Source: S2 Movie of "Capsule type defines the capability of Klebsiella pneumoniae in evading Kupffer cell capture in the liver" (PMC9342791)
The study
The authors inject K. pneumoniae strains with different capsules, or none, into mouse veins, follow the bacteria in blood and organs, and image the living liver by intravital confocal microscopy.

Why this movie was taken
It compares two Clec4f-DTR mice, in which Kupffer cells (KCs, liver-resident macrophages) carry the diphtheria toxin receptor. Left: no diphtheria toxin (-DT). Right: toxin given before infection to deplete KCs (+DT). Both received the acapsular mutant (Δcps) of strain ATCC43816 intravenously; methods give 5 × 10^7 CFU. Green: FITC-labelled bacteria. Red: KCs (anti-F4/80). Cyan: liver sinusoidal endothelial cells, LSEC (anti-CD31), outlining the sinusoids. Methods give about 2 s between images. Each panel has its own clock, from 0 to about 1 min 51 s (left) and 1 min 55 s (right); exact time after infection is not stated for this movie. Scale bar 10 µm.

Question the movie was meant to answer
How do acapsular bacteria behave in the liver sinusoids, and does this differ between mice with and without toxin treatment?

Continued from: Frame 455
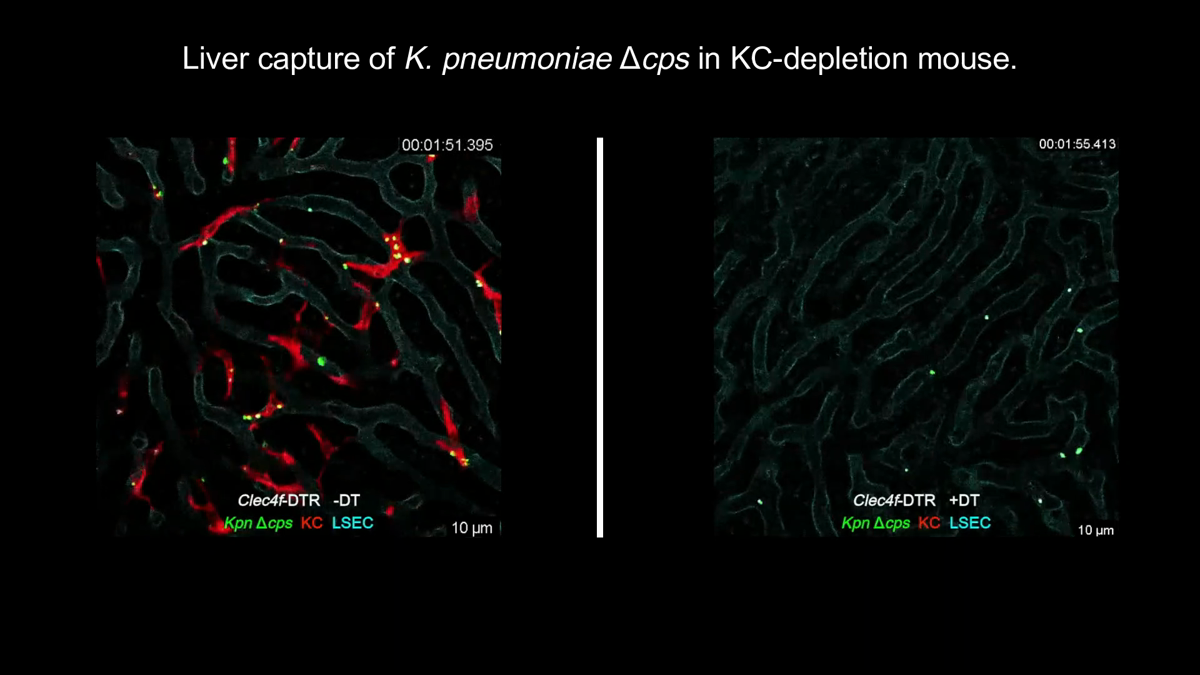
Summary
Liver sinusoids carry blood slowly past Kupffer cells, whose bodies and processes lie in the stream and arrest bacteria on contact. In the untreated mouse, free acapsular bacteria became evident from about 6.9 s, and Kupffer cells began lasting captures at 10.7 to 11.4 s. The large branched cell at a vessel junction held three bacteria by 17.5 s, four by 30.5 s and five by 85.5 s; a small macrophage held a row of three plus one from about 34 s. Many contacts failed, and uncaptured bacteria, including a clump crossing the field at 86.2 to 87.7 s, flowed on. Some captures began with brief slowing or sliding, then firm arrest, which probably reflects increasing receptor binding. Bound bacteria then mostly stayed put to 111.4 s, but engulfment was never resolved.

In the toxin-treated mouse, the CD31-labelled endothelium remained continuous, but Kupffer cells were essentially absent. Bacteria arrived throughout and mostly left between images. A few were retained: one spot from the start, visible on and off to nearly 50 s, one that crept along a sinusoid from 22 to 63 s before leaving, and from about 62 s several longer holds, four of which remained at the end.

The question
Acapsular bacteria are arrested mainly on Kupffer cells, and they mostly pass through sinusoids when these cells are missing. At the end about two dozen bacteria are held in the untreated field, nearly all touching or close to F4/80 signal, against four in the treated one. The contrast is clear at 20.6, 45.8, 88.5 and 111.4 s in the untreated mouse, against 21.3, 47.4, 91.7 and 115.4 s in the treated one. The spots in the last treated image include new arrivals, so they are not all retained. The companion movie with the K23-capsule strain shows the same direction, about ten held bacteria against none.

The movie answers the behaviour question clearly for these two fields, but only partly as a general claim. It shows one field per mouse, with focal shifts, unknown time after infection and possibly unequal delivery. It cannot show whole-liver clearance, killing, the receptors involved or the capsule's effect, since no encapsulated strain is shown in it.

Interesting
1. Kupffer cells differ in their catch. The large junctional cell gained five bacteria, while a central one repeatedly lost contacts. Position, local flow or receptor level could explain this. Confidence is moderate for the difference, low for the cause. Test: map flow with beads, count encounters and captures per cell, and stain receptors.

2. Captured bacteria stayed at cell margins for over a minute, such as the row of three, while one on the large cell shifted against its neighbour at about 55 s and the pair slowly turned. Strong binding may precede uptake by minutes, with the membrane moving what it holds. Confidence is high for persistence and the shift, low for delayed uptake. Test: z-stacks over longer times with a pH-sensitive bacterial label, or antibody labelling of exposed bacteria.

3. Retention without visible Kupffer cells was real but of mixed strength. One bacterium held for about 54 s and another, after creeping, for about 36 s, both to the end; one released after some 33 s; one crept for about 41 s and left. One stayed as a possible leukocyte passed. Endothelial adhesion, narrow vessels or surviving macrophages could hold them. Confidence is high for retention, low for mechanism. Test: compare inert beads and encapsulated bacteria in depleted mice, block endothelial scavenger receptors, and image in three dimensions.

